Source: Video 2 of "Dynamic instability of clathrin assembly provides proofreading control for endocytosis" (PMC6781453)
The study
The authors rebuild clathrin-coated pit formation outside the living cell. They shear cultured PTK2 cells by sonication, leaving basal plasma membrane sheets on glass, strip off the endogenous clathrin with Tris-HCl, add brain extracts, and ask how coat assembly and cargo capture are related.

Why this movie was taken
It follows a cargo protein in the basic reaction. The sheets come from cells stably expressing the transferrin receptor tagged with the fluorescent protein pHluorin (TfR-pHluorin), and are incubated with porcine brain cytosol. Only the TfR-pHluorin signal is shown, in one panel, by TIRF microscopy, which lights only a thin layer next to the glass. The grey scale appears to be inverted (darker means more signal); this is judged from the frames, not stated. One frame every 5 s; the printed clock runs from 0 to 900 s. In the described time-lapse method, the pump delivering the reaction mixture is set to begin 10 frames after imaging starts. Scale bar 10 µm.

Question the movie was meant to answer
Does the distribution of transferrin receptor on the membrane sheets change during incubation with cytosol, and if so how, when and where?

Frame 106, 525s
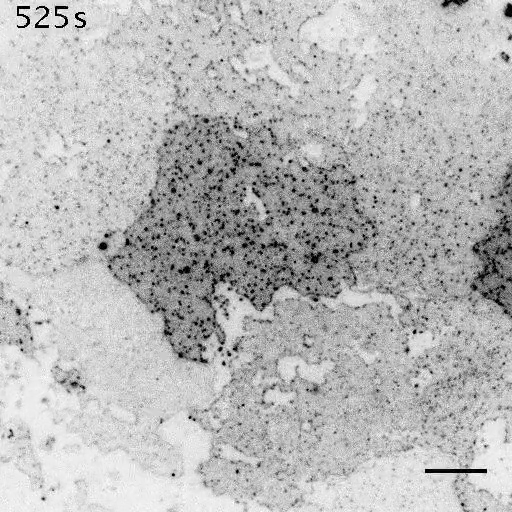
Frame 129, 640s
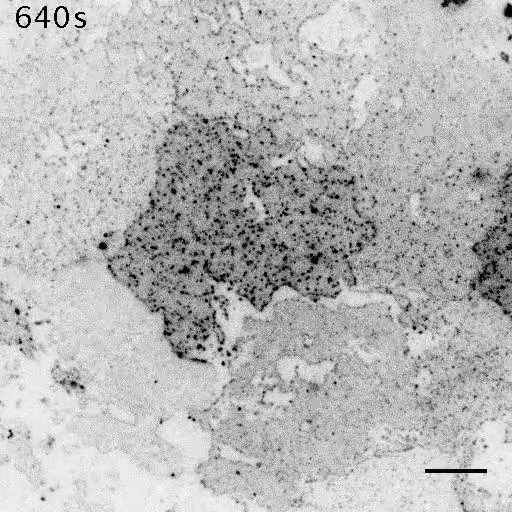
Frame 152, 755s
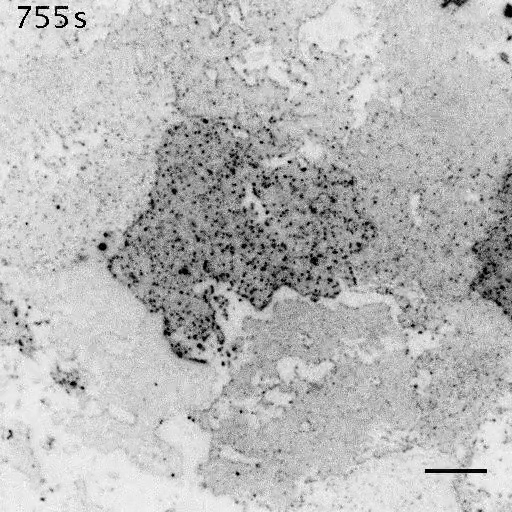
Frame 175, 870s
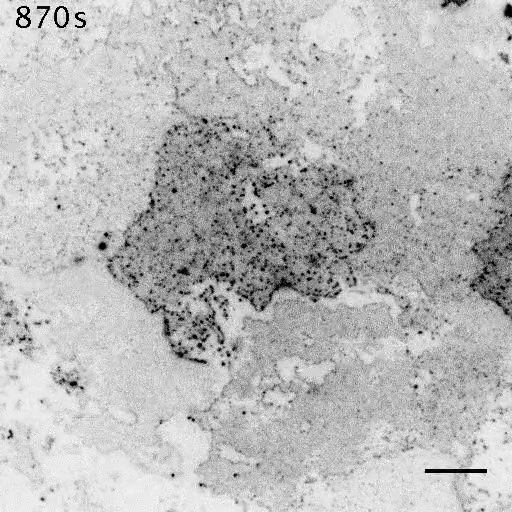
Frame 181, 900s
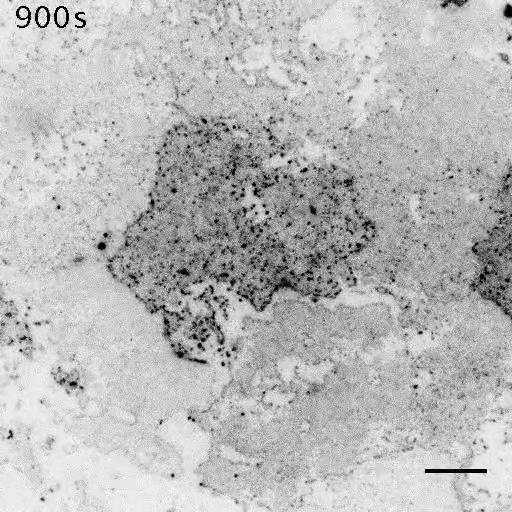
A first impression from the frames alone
Receptor clusters last longest where the membrane perforates, while smooth membrane that lost its clusters stays largely intact. Frames: from about 690 s, gaps widen and branch in the sheet above and in the torn lobe, and a mottled, perforated patch appears at the right of the sheet below. All three keep puncta. The lower-left sheet and the smooth interior of the sheet below have lost nearly all clusters and tear little. Inference: either small membrane islands stop receptor dispersing after coats leave, or persistent coats and invaginations use up flat membrane and raise tension until it tears. The order of events separates the two: the first needs tearing to come before local persistence, the second needs persistence before tearing. The notes mention tearing and persistence mainly for the central sheet, not as a pattern across sheets.

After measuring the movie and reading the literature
Receptor clusters may outlast others beside gaps
On torn-open cell membranes fed brain extract, receptor clusters did not reliably last longer where the membrane newly tore (15 of 26 tears), though clusters beside gaps that were already there lasted longer at 22 of 31 places in this one movie.

No test available here can establish cause: there is no lipid, clathrin or actin channel in this movie, and no other movie shows membrane. The direct test of the finding, tear by tear, came out near chance: receptor clusters beside new tears outlast more distant ones at 15 of 26 tears.

What is seen differs by sheet. In the central sheet 7 of 9 tears agree with the first reader, and spots beside tears keep about all of their peak signal against about 0.7 elsewhere, on a measure not inflated by bare glass. Its lower lobe retracts from an existing notch between frames 108 and 126 and collapses into a thick line and blobs, with clusters left in the strips. The upper-left sheet agrees at 4 of 5. In the sheet below none of 5 agree: near tears 0.04 of peak remains, far from tears 0.33. Only local contrast suggests persistence there, because membrane scraps stand out against glass. That sheet lost most clusters and tore most, so the claim that cleared membrane stays intact is wrong as a sheet rule. Across seven sheets tearing and retention are unrelated (rho 0.04).

A narrower pattern survives. Clusters beside gaps already present outlast distant ones at 22 of 31 gap blocks (sign p=0.03), and retention falls with distance from gap or glass in five of seven sheets after covariates; one is flat and one reverses. The sheet above supplies 17 blocks and agrees at only 10. Video 1 (clathrin) shows a rim effect that disappears after position correction, with a weak trend around pit-free patches. Videos 3 and 4 cannot test it.

On order, the difference appears after opening in 8 of 9 central tears but 17 of 26 overall, and near spots are not more persistent beforehand (11 of 26). Peak cluster load does not predict tearing. This speaks against coats consuming membrane until it rips, without measuring tension. Gap-first is suggested for the central sheet alone.

The source paper attributes clathrin decay to actin-dependent invagination. A closely related sheet assay with GTPγS shows actin-dependent, clathrin-capped tubules. I infer, without a test, that such removal may work poorly at free edges, or that retracting membrane gathers receptor; a chance or contrast explanation remains about as likely. Figures 1-4 and the passages read mention no gap comparison; the founding assay paper was unavailable. What could be new is small: a possible edge effect, in one movie.

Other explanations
A. Persistent coats use up membrane and tear it (about 0.1). Against: before half-opening, near spots exceed far in only 11 of 26 tears, median -0.03; peak puncta load does not predict tearing in any sheet (rho -0.33 to 0.24, none significant). Tension not measured.
B. Islands trap receptor after coats leave (about 0.15). For: central-sheet order. Against: the sheet below, with many scraps, keeps little; old-gap spots sit on continuous membrane. Coats are invisible here.
C. No general gap effect; local contrast artefact plus few, clustered spots (about 0.35). For: sign flips with the measure in the sheet below; 15/26; blocks of 2-4 spots; one movie. Against: old-gap result on the sheet-referenced measure; central sheet.
D. Pre-existing folds and debris at edges: real contributor, but the old-gap effect remains after excluding spots visible at about frame 31. Rim material gathering later is not excluded.
E. Uneven illumination, focus or flow timing: explains the Video 1 rim trend; covariates do not remove the Video 2 trend in five sheets.
F. Pale areas are intact membrane lacking receptor: not excluded without a lipid dye; flap retraction argues against it in the lobe only.

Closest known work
PMC4161027 (opened, passages) is nearest: same PTK2 sheet assay with brain cytosol, ATP and GTPγS; each GFP punctum is a clathrin-capped invagination whose elongation is actin-dependent. Same: preparation and tubule growth. Differs: fixed sheets, no edge-versus-interior or tearing analysis in the passages seen. Left as new: only the possible longer life of cargo clusters beside existing gaps. PMC6781453 (source, opened): decay and its latrunculin dependence; no gap dependence found. PMC10787898 (opened, passages): de-adhesion, tension and pit formation in whole HeLa cells; no torn sheets. PMC4346611 and PMC5856840 (search openings only): tension opposes clathrin polymerisation or regulates the flat-to-curved change. Wu et al. 2010, the founding assay paper, could not be opened.

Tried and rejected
Rejected: new tearing as a general mark of persistence (15/26 tears); sheet-level and tile-level correlations; Video 1 rim effect after covariates; local contrast as sole measure. The first gap mask read uneven illumination as gaps in two sheets and was replaced by a per-pixel pre-cluster reference. An early survival test gave chance rates of 0.16-0.45 at random positions, so counts of 'surviving' spots were dropped for amplitude ratios; in it the sheet above had 0/3 near-tear spots surviving v 36/52 far (p=0.04), against the claim. Lower-left membrane is near the noise (sd 0.53 of its signal). Spot p values ignore clustering within tears; a check counts tears instead, though adjoining blocks and fragments are not fully independent. Frame numbers from scripts are zero-based, one less than file frames.

